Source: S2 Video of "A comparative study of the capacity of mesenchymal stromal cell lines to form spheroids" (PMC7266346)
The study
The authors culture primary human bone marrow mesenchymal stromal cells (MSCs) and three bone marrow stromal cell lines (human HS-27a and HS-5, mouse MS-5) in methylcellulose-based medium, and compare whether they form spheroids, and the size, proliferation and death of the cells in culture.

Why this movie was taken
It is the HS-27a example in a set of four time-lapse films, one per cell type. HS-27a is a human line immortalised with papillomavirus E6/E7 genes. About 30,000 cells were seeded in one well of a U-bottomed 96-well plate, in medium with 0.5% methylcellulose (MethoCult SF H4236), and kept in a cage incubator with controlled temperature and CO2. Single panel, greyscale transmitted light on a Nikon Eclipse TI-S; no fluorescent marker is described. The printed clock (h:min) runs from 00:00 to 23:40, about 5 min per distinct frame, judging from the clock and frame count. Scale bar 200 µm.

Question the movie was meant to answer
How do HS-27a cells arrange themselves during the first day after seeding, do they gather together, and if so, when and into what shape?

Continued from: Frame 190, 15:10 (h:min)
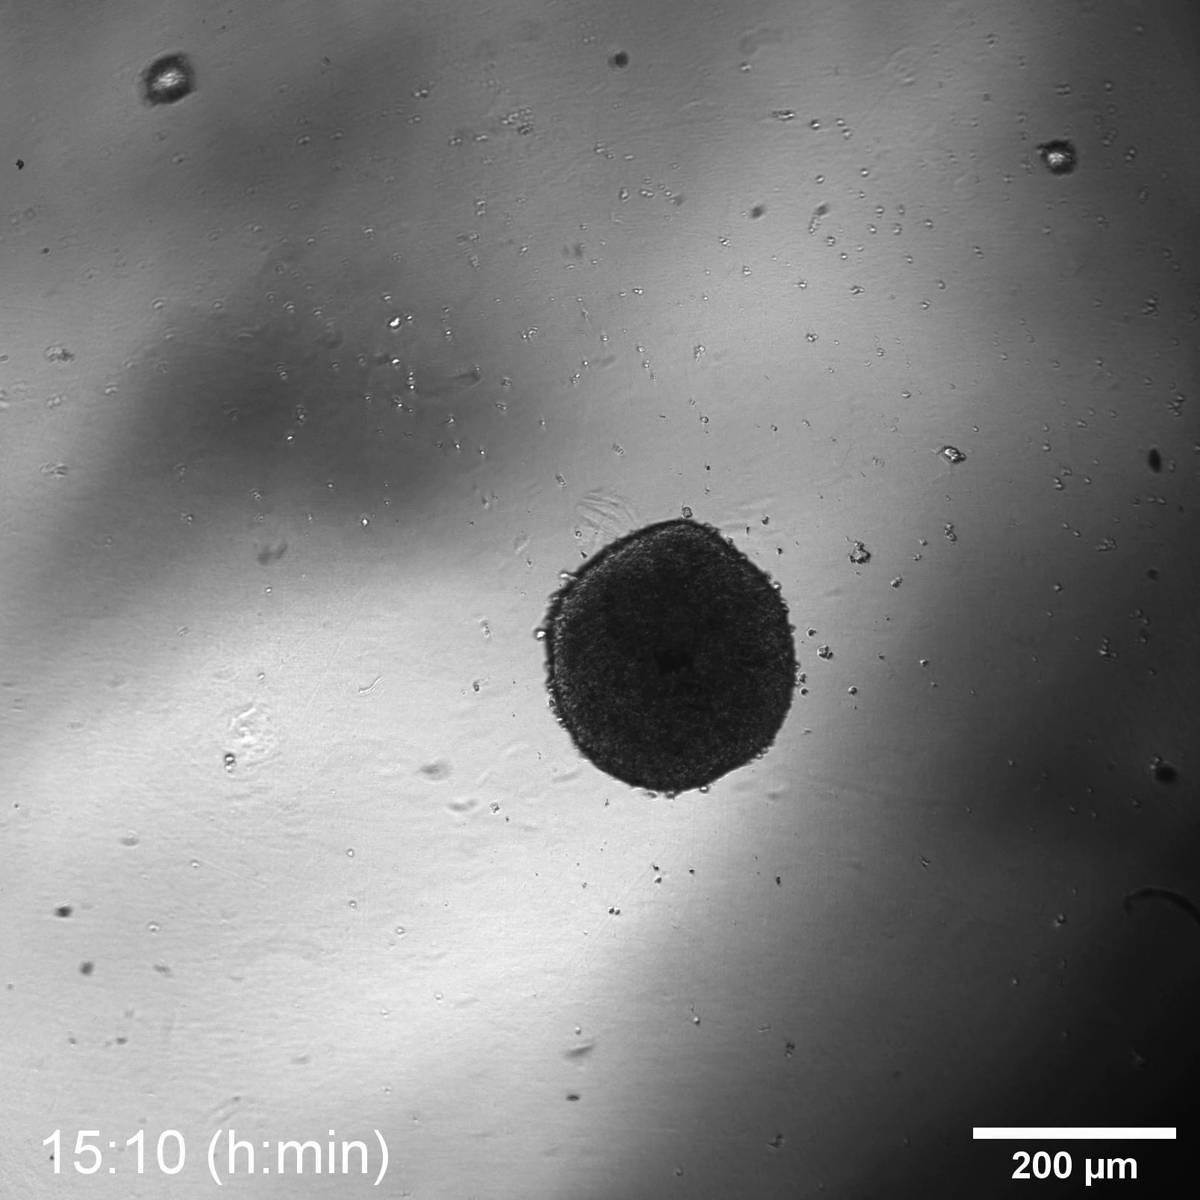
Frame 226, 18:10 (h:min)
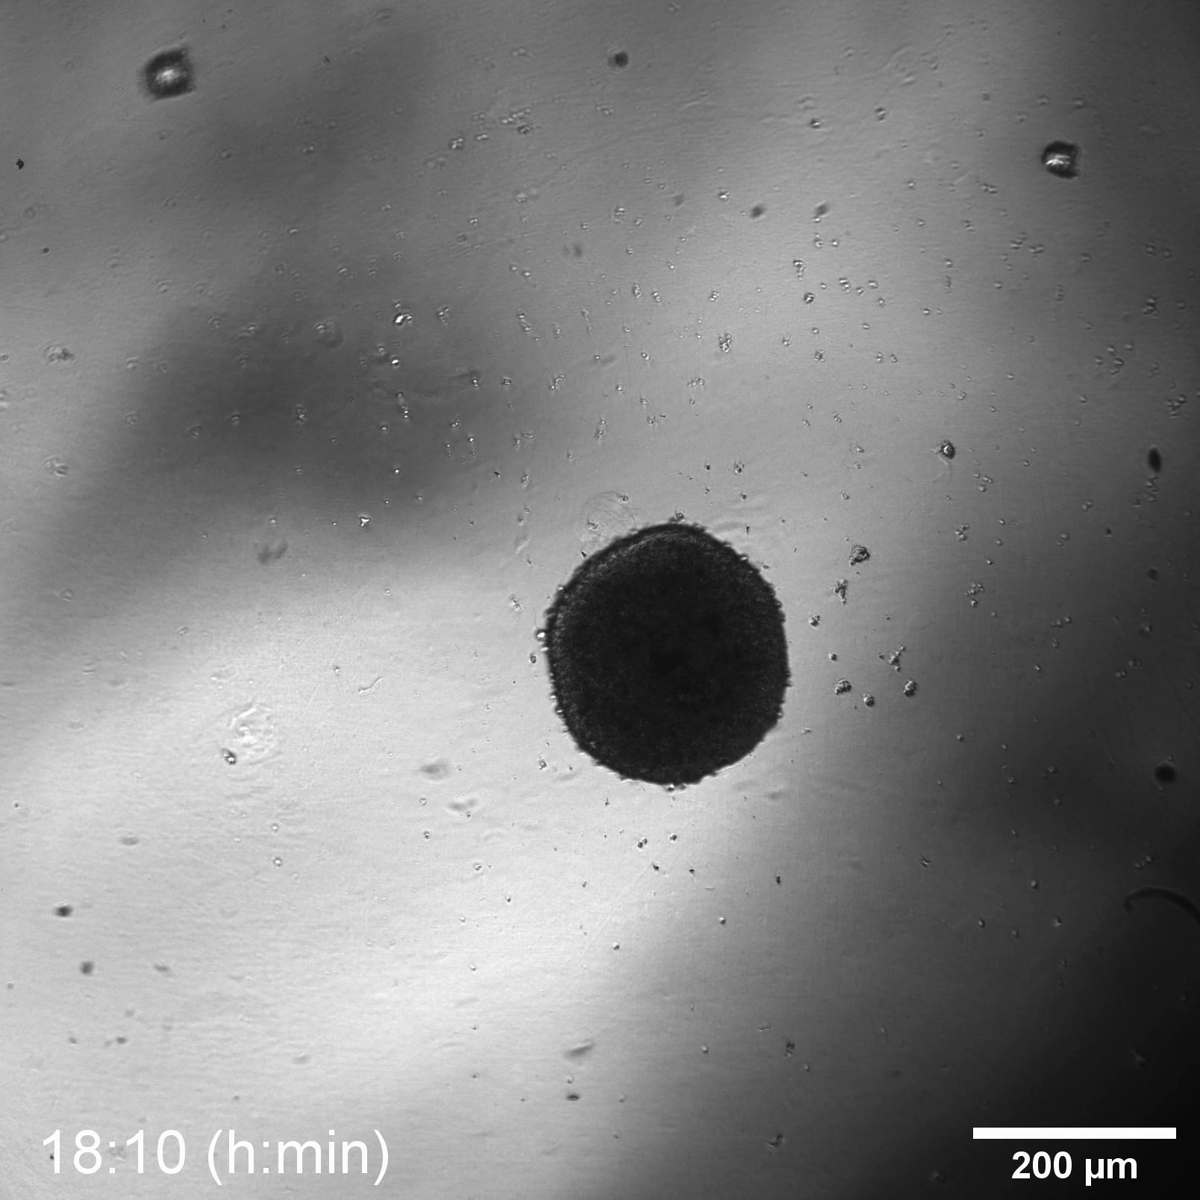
The HS-27a spheroid is approaching a stable shape. Its width falls only from about 245 to 240 µm and its length from 270 to 260 µm, while the upper blunt corner softens into a curve. Little protruding surface remains, so tension from adhesion and actomyosin probably now works against cells already packed tightly. The interior darkens slightly, consistent with further compaction. Cell loss could also shrink the mass, but no obvious shedding is visible.

The singles and small cluster beside the right rim reach it by about 16:10, then new small clusters arrive from the right slope at roughly 1–2 µm/min, too few to enlarge the spheroid.

Contact no longer guarantees sticking: near the upper right, a small cluster appears to touch a stationary clump around 16:40–17:10, then passes it and separates by 18:10. These late stragglers may adhere poorly, perhaps because some are dying, although they could also lie at different depths. Round cells still stud the spheroid's left rim, unincorporated.

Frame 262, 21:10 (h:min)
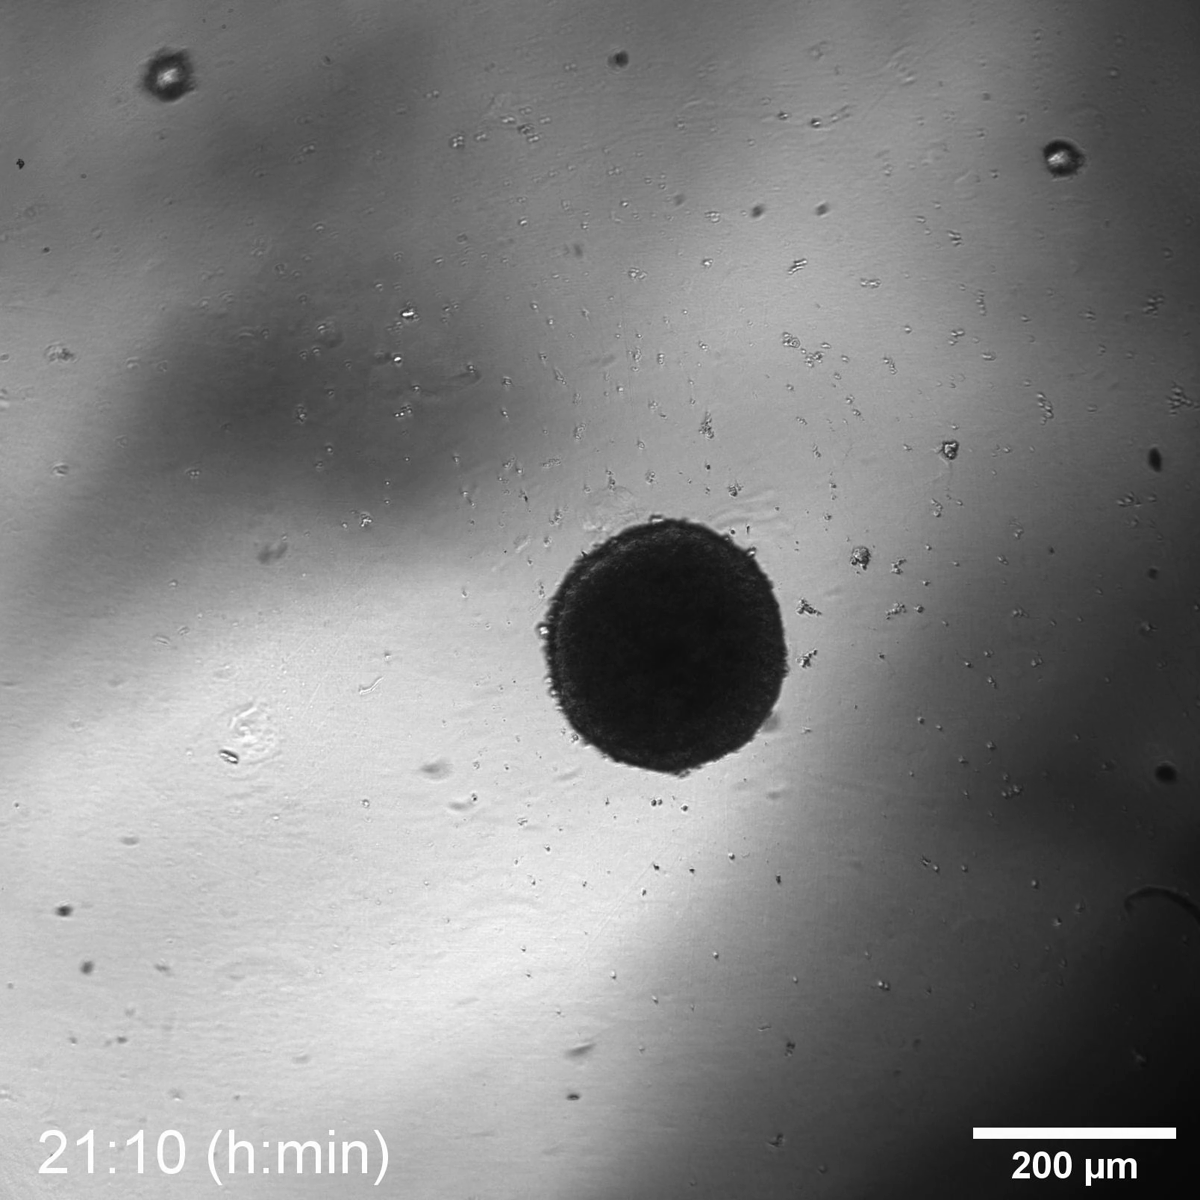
The HS-27a spheroid is near mechanical balance, with only slight rounding left. Its width holds near 235 µm while its length falls from about 260 to 250 µm, and the last corner at the top smooths into the outline. Adhesion and actomyosin tension are probably now matched by the resistance of tightly packed cells. Despite E6/E7, growth does not enlarge the footprint; proliferation may be low, or offset by compaction or cell loss.

Compact clusters still arrive from the right slope at roughly 2 µm/min. One touches the rim by about 18:50 and is gone by 19:10. Two others meet on the way, join by about 18:50 and travel on as one, reaching the rim near 19:20 and disappearing at or beneath it by 19:40, so at least some late arrivals still stick. A faint, blurred lump emerges at the lower right rim from about 19:00, before this pair arrives, possibly cells lodged beneath the spheroid and out of focus. Of two ragged clusters, one keeps creeping at about 0.6 µm/min to within some 25 µm of the rim, while the other slows to about 0.1 µm/min, perhaps because it grips the plastic.

The clumps high on the wall barely change, so they too have reached a stable shape. Round cells on the left rim remain unincorporated.

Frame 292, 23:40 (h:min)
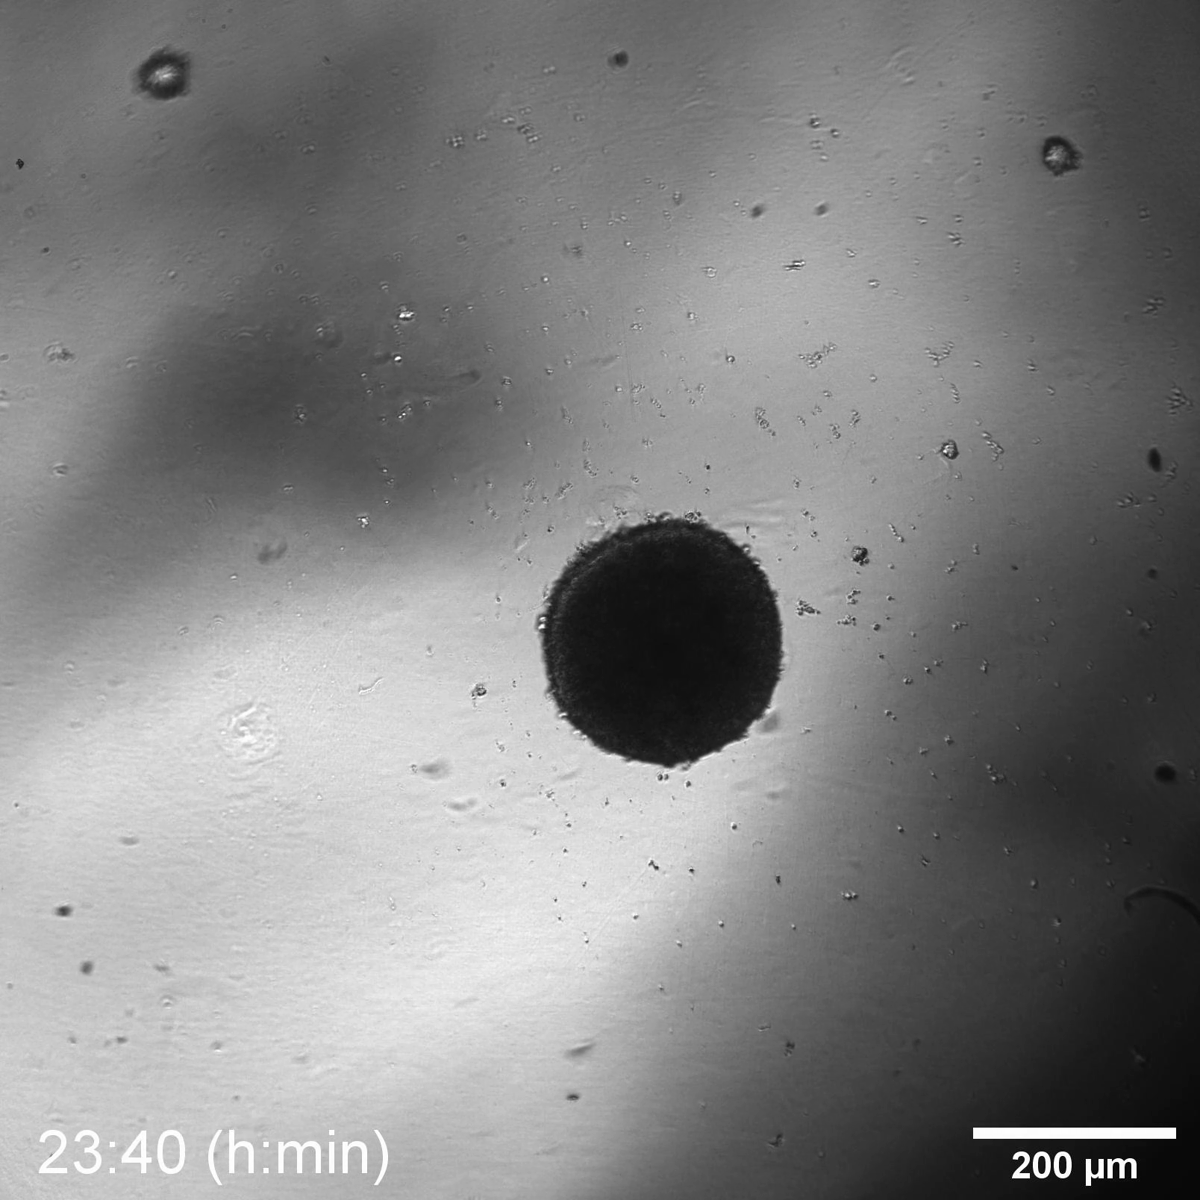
The HS-27a spheroid ends the day stable, cohesive and nearly circular from below. Its width stays near 235 µm and its length falls only slightly, from about 250 to 243 µm, so tension from adhesion and actomyosin is probably almost balanced by tight packing. Stable size does not exclude slow turnover, with division offsetting death.

Gathering now continues only as a trickle. The ragged cluster already close to the right rim reaches it by about 21:35 and then merges or slips beneath; its stalled neighbour stays put. A cluster above descends about 0.8 µm/min and meets the upper rim near 23:15. On the left, a small cluster slides toward the spheroid, slowing from about 2 to 1.5 µm/min as the slope probably flattens, but remains some 60 µm away. Round cells still stud the left rim.

Overall, HS-27a cells gather within hours, form a cohesive disc by about 4 h, then round into one spheroid over roughly 15 more hours. Its depth remains unmeasured.

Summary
HS-27a cells use the sloping well to meet, then cell–cell cohesion to shape themselves. Dispersed round cells (00:00) settle within about an hour and join into strands. Rafts slide inward at 5–20 µm/min, too fast for crawling, so gravity probably drives gathering, perhaps helped by flow. Early contacts hold, giving a porous, branched sheet. From about 01:25 this sheet shrinks evenly, by roughly 15–20% per half hour, around a point more than 200 µm from where free rafts converge. Sliding alone cannot do that, so tension through cell contacts already contributes by 01:55. Holes close almost completely by 03:45.

By 04:10 the cells form a ragged disc about 400 µm wide. It then slips roughly 100 µm in 5 minutes, without obvious tearing, toward the place where loose cells converge, as if its grip on the plastic gave way. Compaction continues: arms are absorbed, the rim smooths and the interior darkens. The aggregate is pear-shaped at 12:10, nearly round by 18:10, and changes little afterwards, ending at about 235 × 243 µm. Adhesion and the cytoskeleton probably do this work; in epithelial lines, E-cadherin, actin and microtubules drive aggregation and compaction (PMC6361217). No molecule was labelled here, so integrin, cadherin and actomyosin roles remain inferred.

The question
HS-27a cells do gather, mostly into one central aggregate. The movie answers when and in what outline clearly, but three-dimensional shape only partly. Cells change from scattered singles (00:00) to strands by 00:50, a porous, already shrinking sheet at 01:55, and a cohesive, ragged disc at 04:10. Rounding is evident by 06:10, an early pear-shaped spheroid by 12:10, and a nearly circular one from 18:10 to 23:40. Two small clumps on the wall and scattered cells stay apart; some late clusters still join each other, while one passed a clump without sticking. Darkening suggests depth, but a view from below cannot distinguish a sphere from a flattened dome, and epithelial aggregates can still be discoidal at 24 h (PMC6361217). One well also cannot show how reproducible the timing is.

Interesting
First, the sheet contracts off-centre, then slips. Between 01:40 and 04:10 cells near the well bottom are drawn away from it, and the whole disc later slides back. This suggests a self-contracting network held by patchy grip on the plastic. In the companion HS-5 film the sheet shrinks equally evenly, but around a point near the middle of the field, where pull and slope cannot be told apart. Confidence is fairly high for the motion, moderate for the grip, low for actomyosin. Test with blebbistatin and a non-adhesive well coating.

Second, two clumps high on the wall change from ragged at 04:10 to compact at 12:10, almost in place, then stay stable. Rounding therefore seems intrinsic to small groups, without the main mass. Confidence is fairly high for this, low for mechanism. Test with calcium removal or cadherin and integrin blocking.

Third, cell size allows most of the seeded cells to be in the spheroid. Cells measure about 7–8 µm, so a 240 µm sphere would hold roughly 20,000–40,000, close to the 30,000 seeded; a flattened dome would hold fewer. The 01:55 sheet would hold only some 8,000–9,000 as one layer, so cells were already layered, or many arrived later. Confidence is moderate, since cell size dominates the estimate. Test with side-view or light-sheet imaging and dissociated cell counts.

